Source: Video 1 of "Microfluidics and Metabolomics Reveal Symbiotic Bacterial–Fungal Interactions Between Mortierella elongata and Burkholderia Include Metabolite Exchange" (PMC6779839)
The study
The authors work with two microbes from the poplar root zone, the fungus Mortierella elongata (strain AG77) and the bacterium Burkholderia (strain BT03). They use plate co-cultures, liquid cultures, microfluidic channels and metabolite measurements to ask whether and how the two affect each other's growth.

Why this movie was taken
Measuring the radius of a whole colony averages over many hyphae, so the authors filmed the colony edge in co-culture on an agar plate (malt extract agar, according to the text). The fungal colony is on the left and the Burkholderia colony is on the right, with agar between them. It is a single view, with no fluorescent marker described; the paper does not explain the blue colour. The movie covers 6 h in 72 frames, which would be about 5 min per frame if evenly spaced (the interval is not stated). No clock or scale bar is visible in the frames seen, and the scale is not given.

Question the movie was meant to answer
How do the edge of the fungal colony and its individual hyphae behave over time when a bacterial colony is nearby?

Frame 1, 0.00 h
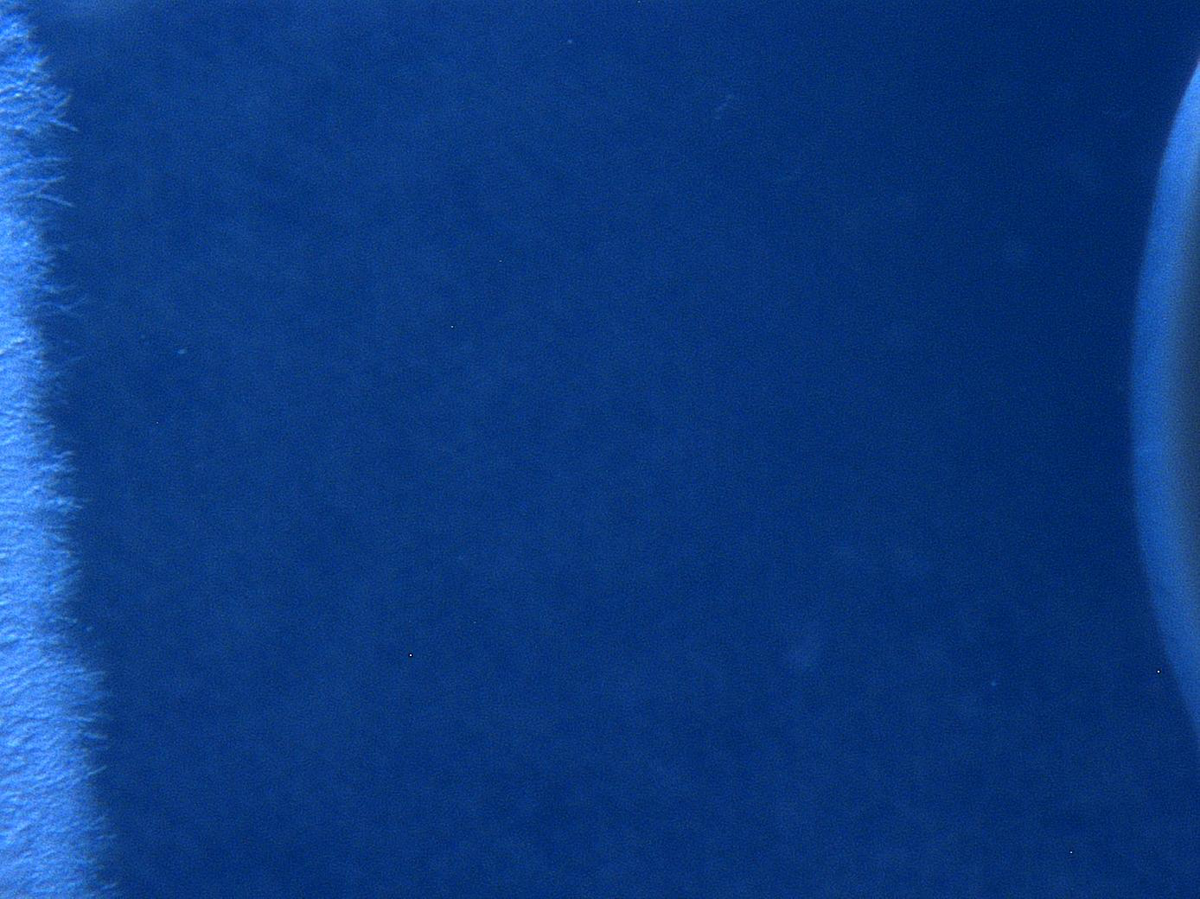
Two colonies share an agar plate without touching: Mortierella elongata, a mat of branching filaments, and Burkholderia, a smooth-edged mound of dividing cells. The fungus advances only at its margin. In filamentous fungi generally, each hypha extends at its tip, where vesicles deliver membrane and wall-building enzymes while turgor pushes the soft new wall outward. Mortierella hyphae have few cross-walls, so cytoplasm from well behind the edge can stream forward to feed the tips, and branching fills in the mat behind them. Burkholderia could act at a distance by releasing diffusible or volatile compounds, changing pH, or depleting nutrients. The experiment asks how the fungal front, and the separate hyphae that make it up, behave under that possible influence.

At the start, the fungus has a dense mycelium, bright probably because packed hyphae scatter light, ending in a fringe of short hyphae pointing mostly outward toward the bacteria. The front is uneven, with some sectors slightly ahead, so tips have not all reached the same distance. No hyphae are resolved crossing the wide agar gap, so any early influence would have to travel through agar or air. One frame cannot show whether these tips are growing or stalled.

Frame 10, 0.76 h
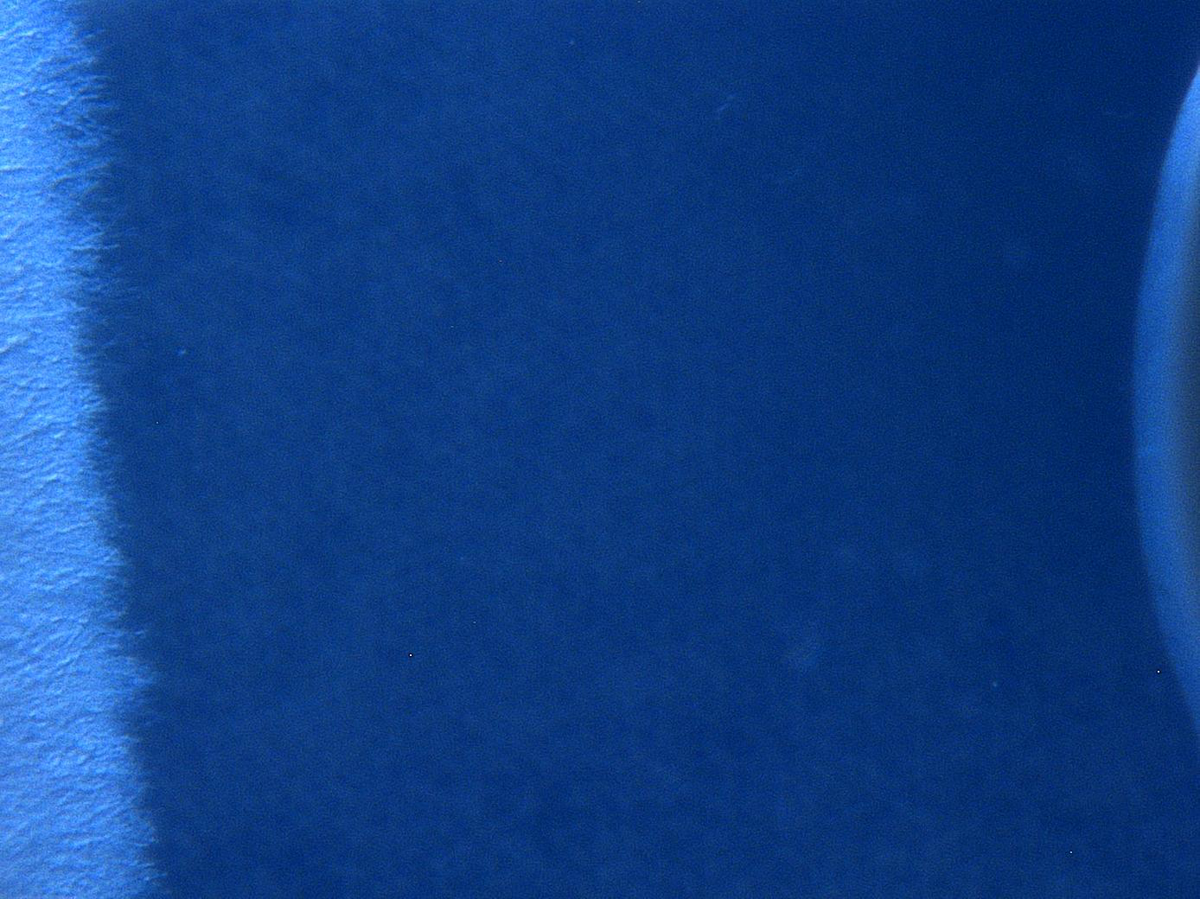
The hyphal tips are growing, which settles the question left open by the first frame: the whole fungal margin has moved toward the bacteria by roughly a twentieth of the gap, while specks in the agar have stayed put, so this is extension and not drift. The advance is gradual and similar along the margin, and sectors that led at the start still lead. This fits many tips extending in parallel, probably each supplied by its own stretch of mycelium behind it.

The dense mat moves forward with the fringe, which stays short. New branches and later-arriving hyphae are therefore probably filling the space behind the leaders about as fast as those leaders extend, though single branching events are not resolved.

The Burkholderia edge does not measurably expand, so the fungus alone is closing the gap. No local stalling or turning away appears, but without a bacteria-free colony for comparison, a uniform slowing could go unnoticed.

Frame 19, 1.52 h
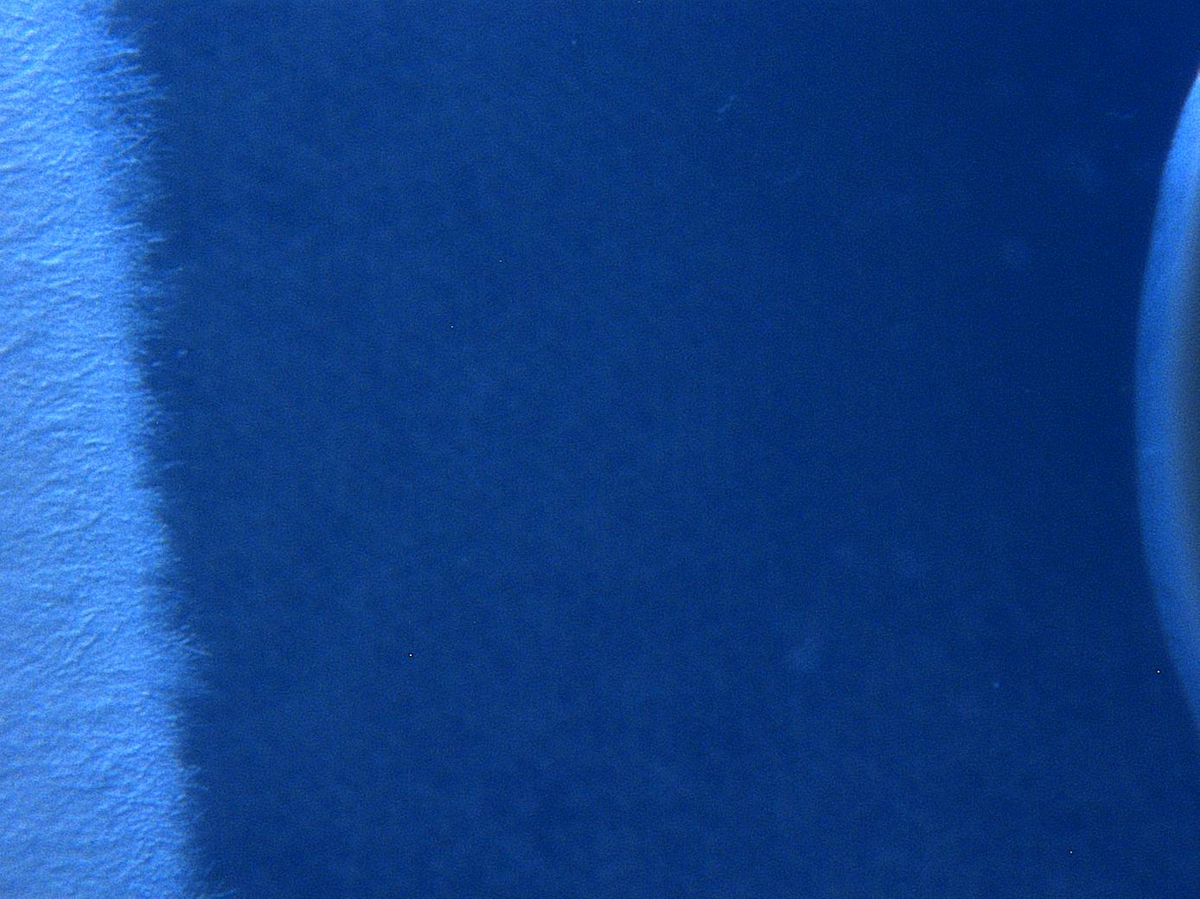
The Mortierella front is still extending at about its earlier pace, moving forward by roughly another twentieth of the starting gap and nearing a stationary speck in the agar. I see no pause or burst, so tip growth seems to be in a steady state, with vesicle supply from the mycelium behind probably matching what the tips consume. In many fungi, such a constantly supplied peripheral zone gives linear colony expansion.

The leading sector keeps its lead, and its hyphae splay slightly as they emerge. Fungal hyphae commonly grow away from their neighbours, probably into less depleted agar, which could explain this spread. The dense mat again follows close behind, consistent with continued branching and infilling.

The Burkholderia edge remains in place. If its compounds are reaching the tips, they have not produced a visible progressive slowdown, though a constant inhibition already in place remains possible. At this rate, the colonies would not touch within the 6 h filmed.

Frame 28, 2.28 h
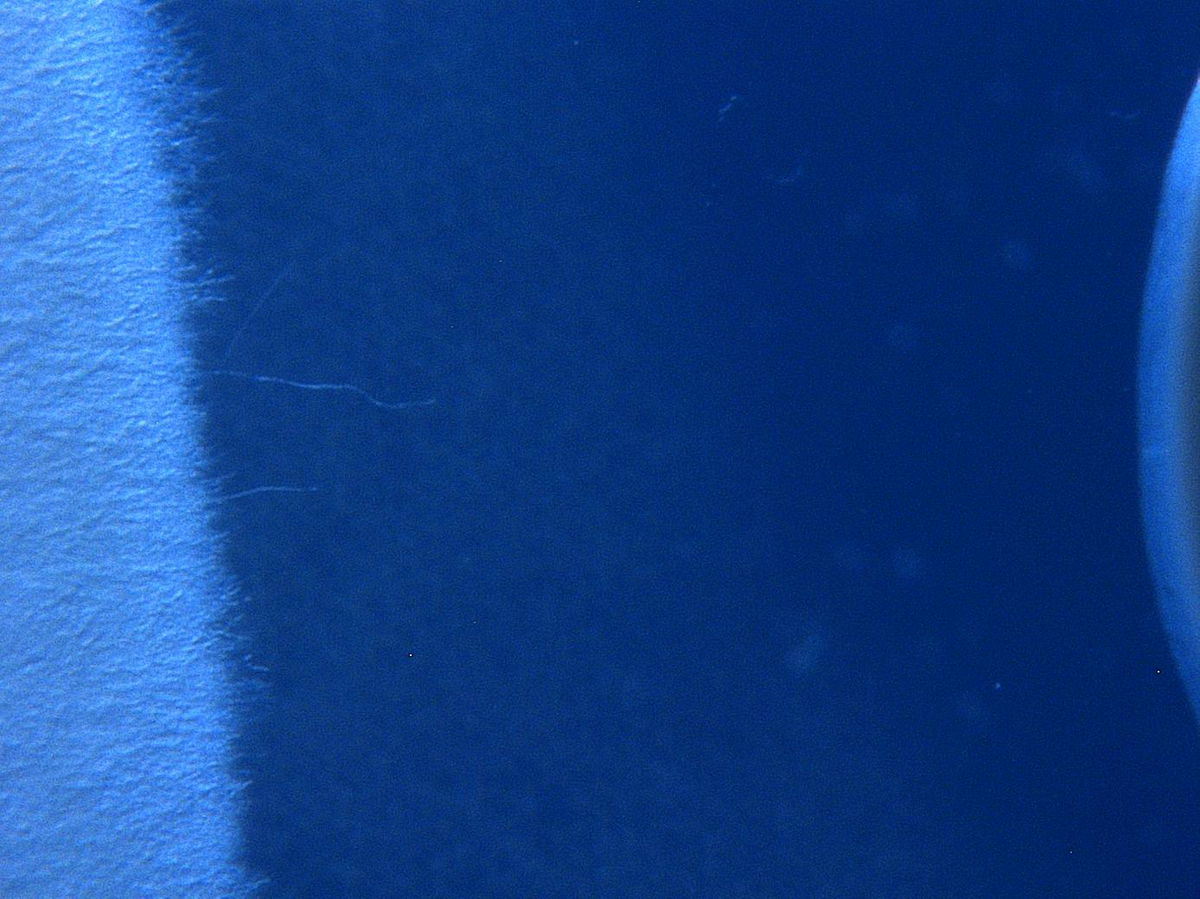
Single Mortierella hyphae now lie far ahead of the colony front, but they probably did not get there by growing across the agar in view. A shorter one appears at 1.94 h. At 2.20 h a much longer, kinked one spans about a quarter of the remaining gap, with a fainter filament angling away near its base. Each appears at full length within a single 5 min step, and the two clear tips then stay put. Tip growth would have to run at roughly twenty and forty times the front's speed, then stop abruptly. More likely, aerial hyphae that had grown above the focal plane sagged or fell onto the agar. A brief burst of tip growth cannot be excluded.

Over the same period a fine haze over the agar starts to clear from the bacterial side. It is probably evaporating condensation rather than a secretion, since specks beneath it become sharper. Drier air could help aerial hyphae fall, but that is a guess. The haze still covers the agar next to the fungus, so its clearing did not simply unveil these hyphae.

The main margin keeps its steady pace, so its tip supply seems undisturbed. The Burkholderia edge stays still, and nothing links the fallen hyphae to a bacterial signal.

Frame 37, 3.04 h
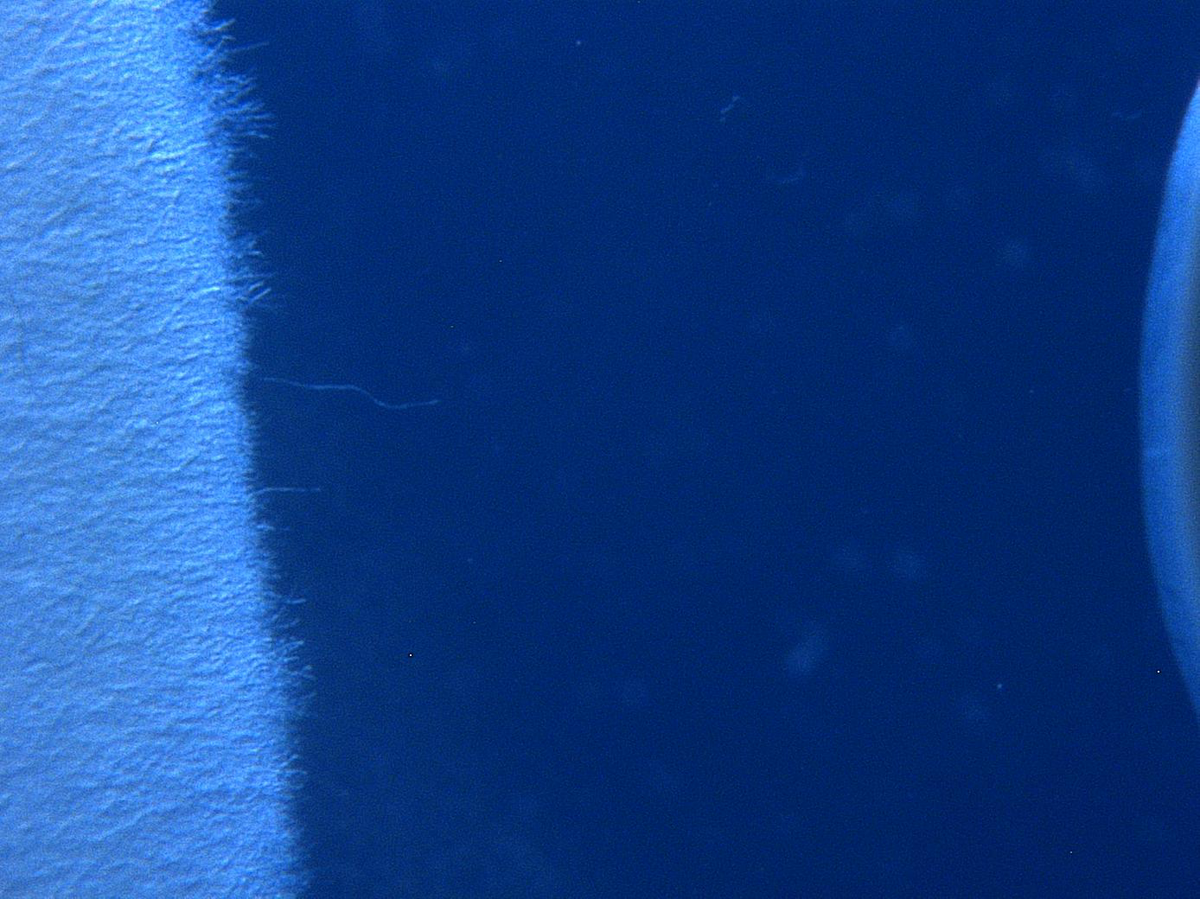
The two outlying Mortierella hyphae have stopped while the colony behind them keeps growing, so they are not acting as scouts leading the advance. Over about 45 min their tips hardly move and no side branches appear. The main margin closes roughly another twentieth of the starting gap and is overtaking their bases, leaving the shorter one with about two-thirds of its earlier exposed length.

This strengthens the idea that they are fallen aerial hyphae, probably with little tip growth because of drying, damage or poor cytoplasmic supply. The faint angled filament fades by 2.54 h, before the front could have covered all of it, so it probably shifted out of focus or collapsed. Local bacterial inhibition is a weaker explanation, at least for the shorter hypha: the leading sector's fringe is almost as far forward and still extending.

The haze over the agar retreats almost to the fungal margin, probably as condensation evaporates. The fringe looks crisper and narrower partly because of this, so its shape is not good evidence of a change in branching. The Burkholderia edge shows no measurable spread, and the fungal front still shows no progressive slowing as it nears.

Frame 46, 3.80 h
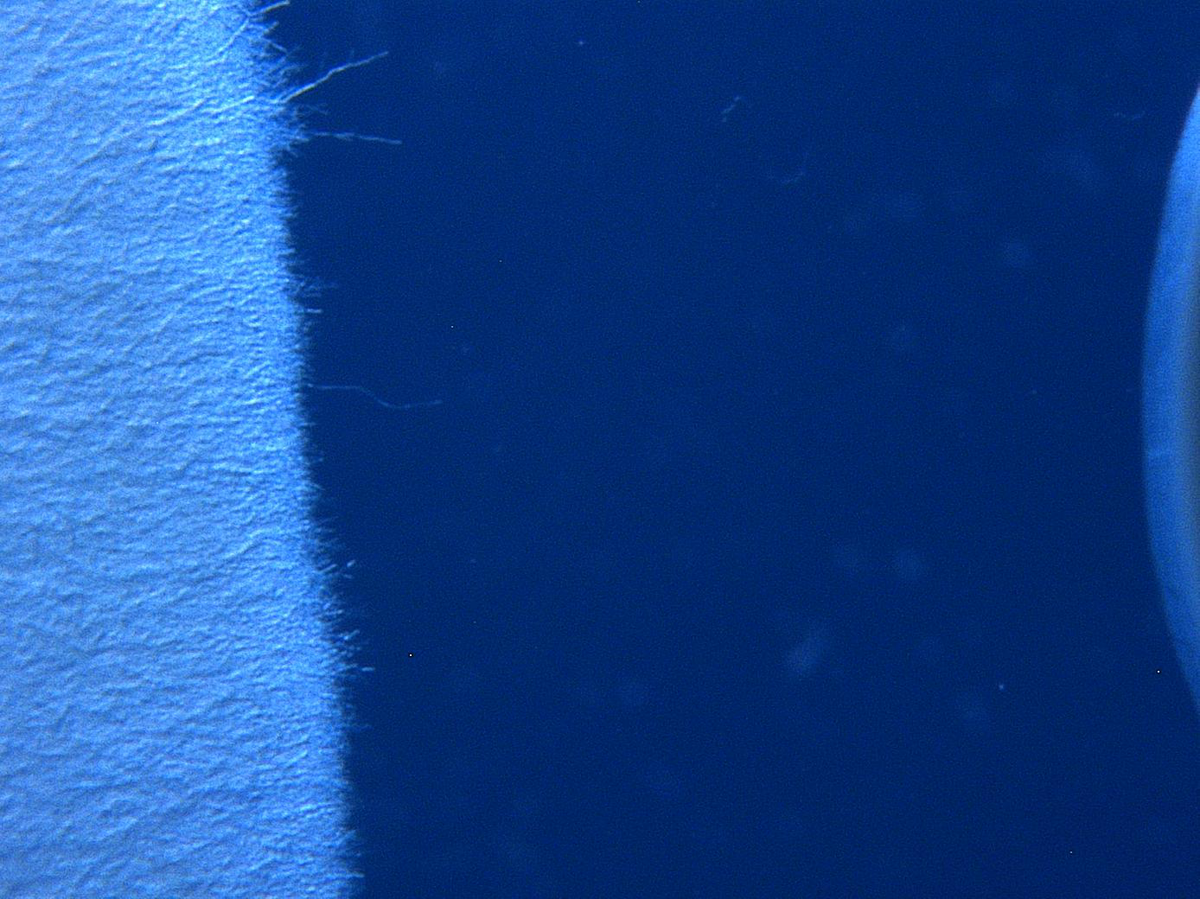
More Mortierella hyphae have suddenly appeared beyond the margin, this time as a cluster, and they again look laid down rather than grown. Between 3.63 and 3.72 h, at least two long filaments appear together, reaching about a seventh of the remaining gap beyond the mat edge, then hold still to 3.80 h. Covering that distance in one 5 min step would take well over ten times the front's speed. They arrive with short side branches already formed, which a brief burst of tip extension would not easily produce. The brightest can be followed back across the dense mat, as expected of a hypha lying on top of it, so part of the aerial mycelium probably sagged or collapsed there. Their diverging angles give little sign of steering toward Burkholderia.

The substrate front closes about another twentieth of the starting gap without visible slowing. It has virtually engulfed the shorter stalled hypha and is covering the base of the long one, whose tip still has not moved. Infilling therefore does not depend on these outliers. The Burkholderia edge shows no measurable spread.

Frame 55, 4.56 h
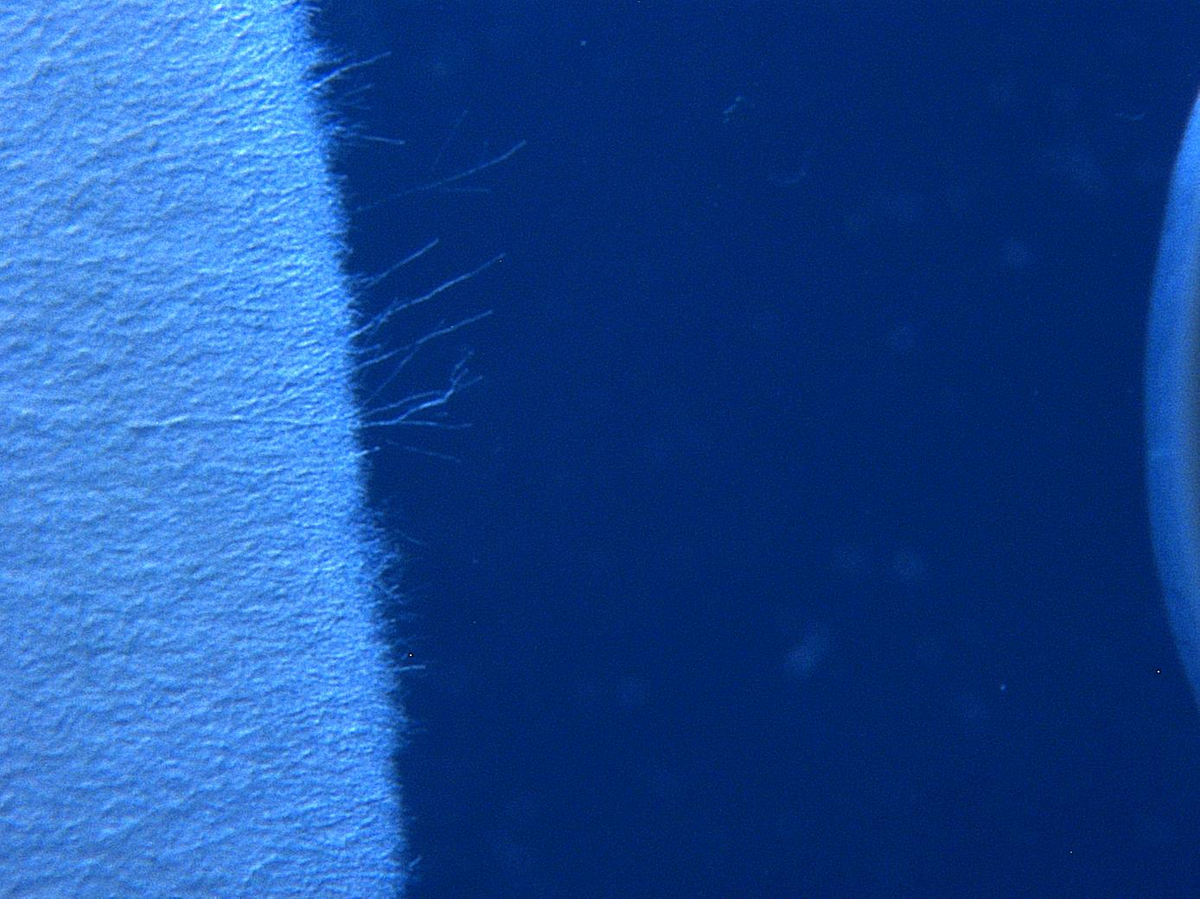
Aerial Mortierella hyphae are coming down onto the agar in larger groups, while the substrate front keeps growing at its own steady rate. At 4.06 h a hypha with several side branches, reaching about a quarter of the remaining gap, and two short, bright ones appear together. Between 4.31 and 4.39 h, about half a dozen more follow, reaching about a fifth of the gap. Growth would have to run at around twenty times the front's speed or more, and start and stop in many hyphae at once, with branches already made. Collapse of a shared tuft is more likely, though not proven.

The fan then rearranges. By 4.48 h a bright forked strand stretches out where bent, coiled filaments lay one step earlier, while most other tips hold still. The faint hypha stranded since 2.20 h is broken up at 4.39 h and all but gone by 4.48 h. Such shifts fit slack hyphae swinging or being dragged across a wet surface, not tip extension. A bead on the side-branched hypha disappears by 4.31 h. It was probably a liquid droplet, and surface tension may help pull hyphae down. Most of the fan tilts to one side rather than converging on Burkholderia.

The margin closes another twentieth of the starting gap, and the bacterial edge shows no clear spread.

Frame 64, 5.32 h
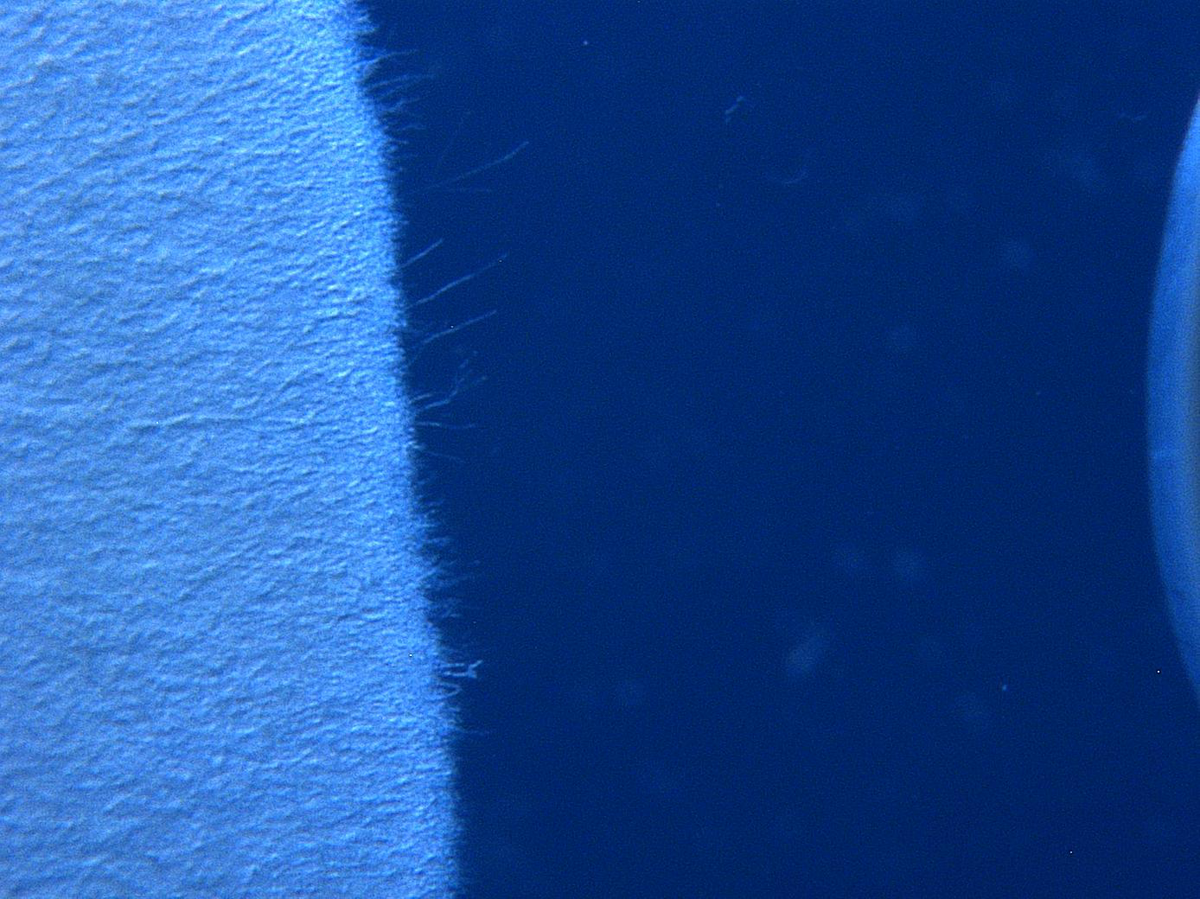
The growing Mortierella front is absorbing the stranded hyphae rather than building on them. The fan that appeared around 4.4 h has not lengthened: its tips stay fixed on the agar while the margin covers its bases, leaving roughly half to two-thirds of the exposed length. Nearly an hour without extension fits fallen, poorly supplied aerial hyphae. They also dim, probably because they settle into the agar's water film and scatter less light, though loss of contents is possible.

A small tuft at a more advanced part of the margin does what the fan does not: it appears to grow. A short segment comes into view just ahead of the mat at 4.65 h, lengthens a little in every 5 min step, and forks at its tip at 5.07 h into prongs that extend in turn. It starts at about the front's speed and slows to roughly half of it, so the mat gains on it. Gradual extension followed by splitting is what tip growth with apical branching should look like, and it shows how different the sudden arrivals are. Its base is not visible at first, so it may have surfaced from the agar or come into focus.

The margin gains another twentieth of the starting gap without visible slowing, and Burkholderia's edge shows no clear spread.

